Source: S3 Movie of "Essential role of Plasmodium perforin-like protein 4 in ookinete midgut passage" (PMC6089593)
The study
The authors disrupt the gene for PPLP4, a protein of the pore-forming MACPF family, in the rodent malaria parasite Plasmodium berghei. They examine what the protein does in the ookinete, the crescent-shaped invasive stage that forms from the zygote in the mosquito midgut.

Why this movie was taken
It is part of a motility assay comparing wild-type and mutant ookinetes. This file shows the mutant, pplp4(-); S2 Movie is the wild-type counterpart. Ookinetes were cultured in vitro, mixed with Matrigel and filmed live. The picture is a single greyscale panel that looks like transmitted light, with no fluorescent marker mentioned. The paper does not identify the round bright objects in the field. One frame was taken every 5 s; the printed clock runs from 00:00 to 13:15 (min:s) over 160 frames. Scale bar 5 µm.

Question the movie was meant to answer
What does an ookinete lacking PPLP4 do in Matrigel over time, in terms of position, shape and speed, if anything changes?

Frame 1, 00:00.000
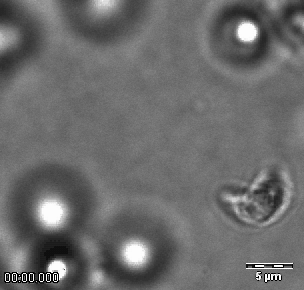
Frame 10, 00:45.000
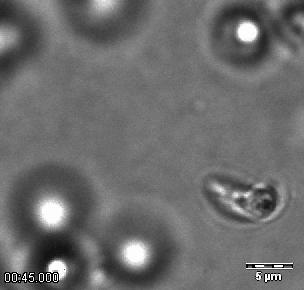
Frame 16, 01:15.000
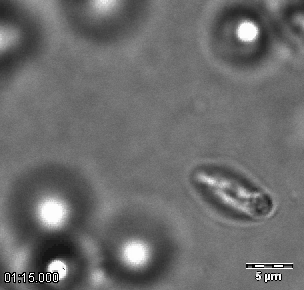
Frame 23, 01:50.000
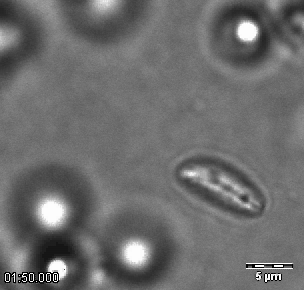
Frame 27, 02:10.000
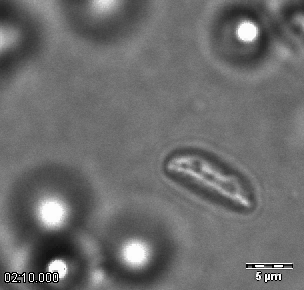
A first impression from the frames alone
Side of turn and direction of depth crossing are locked, and the sign points to a left-handed path in the mutant. Seen: when the front changes from bright core to dark core (about 03:20 and 09:30), the heading turns counter-clockwise. When it changes from dark to bright core (about 06:25), the heading turns clockwise. The body curve already present at 00:00 has a dark-cored rear and bright-cored front around a clockwise bend, so it obeys the same rule. At the end the dark-cored front turns clockwise as its contrast fades, as the rule predicts. A helix lying roughly in the image plane must behave this way, because projected turns fall where depth changes fastest; random steering need not. Established: by the Becke-line rule, a cell denser than its medium has a bright core when it lies farther from the objective than the focal plane. Inference: with net travel along the image's horizontal axis, away from the starting side, the combination gives a left-handed helix, the handedness published for wild type in Matrigel (PMC4286792). This goes beyond the summary, which said handedness could not be read. It depends on the cell having a higher index than the gel and on the image not being mirrored by the optics or file handling. It rests on three crossings plus two partial ones in one cell.

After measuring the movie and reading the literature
Mutant malaria ookinete probably keeps its corkscrew path
In one film of one malaria ookinete lacking PPLP4, turns to one side go with the front crossing focus one way and turns to the other side with the opposite crossing, as on a corkscrew path; whether that corkscrew is left-handed, and whether it matches wild type, is not established by the two films available.

The handedness claim cannot be settled here: it needs a focus series with known stage direction and a mirror test, and the one direct test possible, a signed-rotation score, has the left-handed sign in the mutant but is not significant (p 0.11-0.47). What remains is narrower.

Wild-type ookinetes in gel bore along a corkscrew that is almost always left-handed (PMC4286792). In this film of one pplp4(-) ookinete, the front changes from bright-cored to dark-cored at frame 41 while turning 48 degrees counter-clockwise, back at 76 while turning 76 degrees clockwise, and again to dark at 116 while turning 123 degrees counter-clockwise: 3 of 3. The bend at frame 1 and a weak last turn also fit. Static neighbours keep their contrast and drift is below a third of a pixel. Each crossing starts at the front and reaches the rear 20-35 frames later, so the body threads through the place where its front crossed focus. Contrast goes with sideways velocity (r = -0.83 for the tip) more than with sideways position (-0.47), and does so in both halves. That is what a helix predicts and a tilted flat zigzag does not, although the measured phase is short of a perfect quarter cycle.

Three agreeing crossings are less than they seem. Crossings must alternate, and turns alternate in any weaving path, so the cell yields about one independent sign. The wild-type film, also one cell, agrees in part: its only front crossing has the mutant's sign and 2 of 3 large turns fit, but in frames 131-142 it swings 51 degrees counter-clockwise with its front still bright, and over frames 91-160 the velocity-contrast relation is reversed (+0.74). Locking at every bend is therefore not general.

The left-handed sign is geometrically right if bright means farther from the objective and the image is not mirrored. Neither condition is documented in the passages read, and workers who measured hand treated mirroring as a hazard. The published norm, more than this film, makes left likely.

The source paper reports motility and speed only. Its micrographs show a pellicle with regularly spaced microtubules, and helix loss is known from IMC1h knockouts, which change cell shape, so a preserved helix is expected. Cause, and any role of PPLP4, are untested. This is an ordinary, probable case of a known behaviour.

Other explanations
1) Tilted planar zigzag: predicts index in step with lateral position; seen r = -0.47 overall, +0.05 and +0.42 by half. But the best position match (-0.87) comes at a 12-16 frame lead, 60-75 deg rather than 90, so not a pure helix. About 0.08. 2) Irregular steering with chance alignment: heading-index surrogate p 0.016-0.054, but rotation score p 0.11-0.47 and one independent sign; WT frames 126-160 show uncoupled steering. About 0.12. 3) Right-handed path with mirrored image or inverted contrast rule: the pixels cannot exclude it; only the published norm disfavours it. About 0.25, for the sign only. 4) Focus drift, splicing or display artefact: excluded by static objects, low drift and the moving crossing. <0.02. 5) Body roll changing contrast without depth change: does not explain a boundary that passes front to rear. About 0.03.

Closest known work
Nearest: PMC4286792 (opened): WT P. berghei ookinetes in Matrigel, 3D tracking, chirality +80 +-21% left-handed, radius 2.2 µm, pitch 12.6 µm, period 1.6 min; IMC1h knockout loses the helix. Same: helical gliding, similar pitch (about 10 µm here). Differs: handedness analysed in 3D over many cells, no pplp4 mutant; this cell's period is about four times longer. Left as new: a likely helical path in one pplp4(-) cell. PMC3402405 (opened): 84% of motile WT ookinetes glide helically, IMC1h-KO straight; no hand in passages read. PMC3906025 (opened): Toxoplasma left-handed in Matrigel, with chirality reference slides. PMC6760768 (opened): OMD mutant, no productive movement. PMC1916484 (PPLP5; not opened, title and opening only).

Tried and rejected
Against the reading: signed-rotation score, mutant -1.35 (p 0.29) tip and -1.32 (p 0.37) centroid, halves p 0.11-0.47; WT -0.06 (p 0.93) tip and -0.42 (p 0.65) centroid, halves p 0.19-0.89. WT lateral tip velocity versus index: -0.04 overall, -0.80 at frames 23-90, +0.74 at 91-160; WT lateral position versus index -0.95 at 91-160, as for a planar or steered path. WT heading versus index: raw -0.69 (p 0.14), detrended -0.55 (p 0.084), -0.29 to -0.32 with other indices (p about 0.2); frames 126-160 r = -0.07. Mutant centroid lateral velocity drops to -0.43 in the first half, equal in size to position (+0.41). Turn rate versus index rate r = -0.76, circular-shift fraction 0.068. The 3 µm geodesic heading was quantised and replaced by a zone-centroid heading. WT frames 1-21 badly segmented and dropped from correlations. Projected centroid 2.2 and tip 3.2 µm/min are below the paper's 5.4 mean; depth travel is missing and their tracking differs, so nothing is claimed. Search for helix hand from single-plane defocus: nothing relevant.

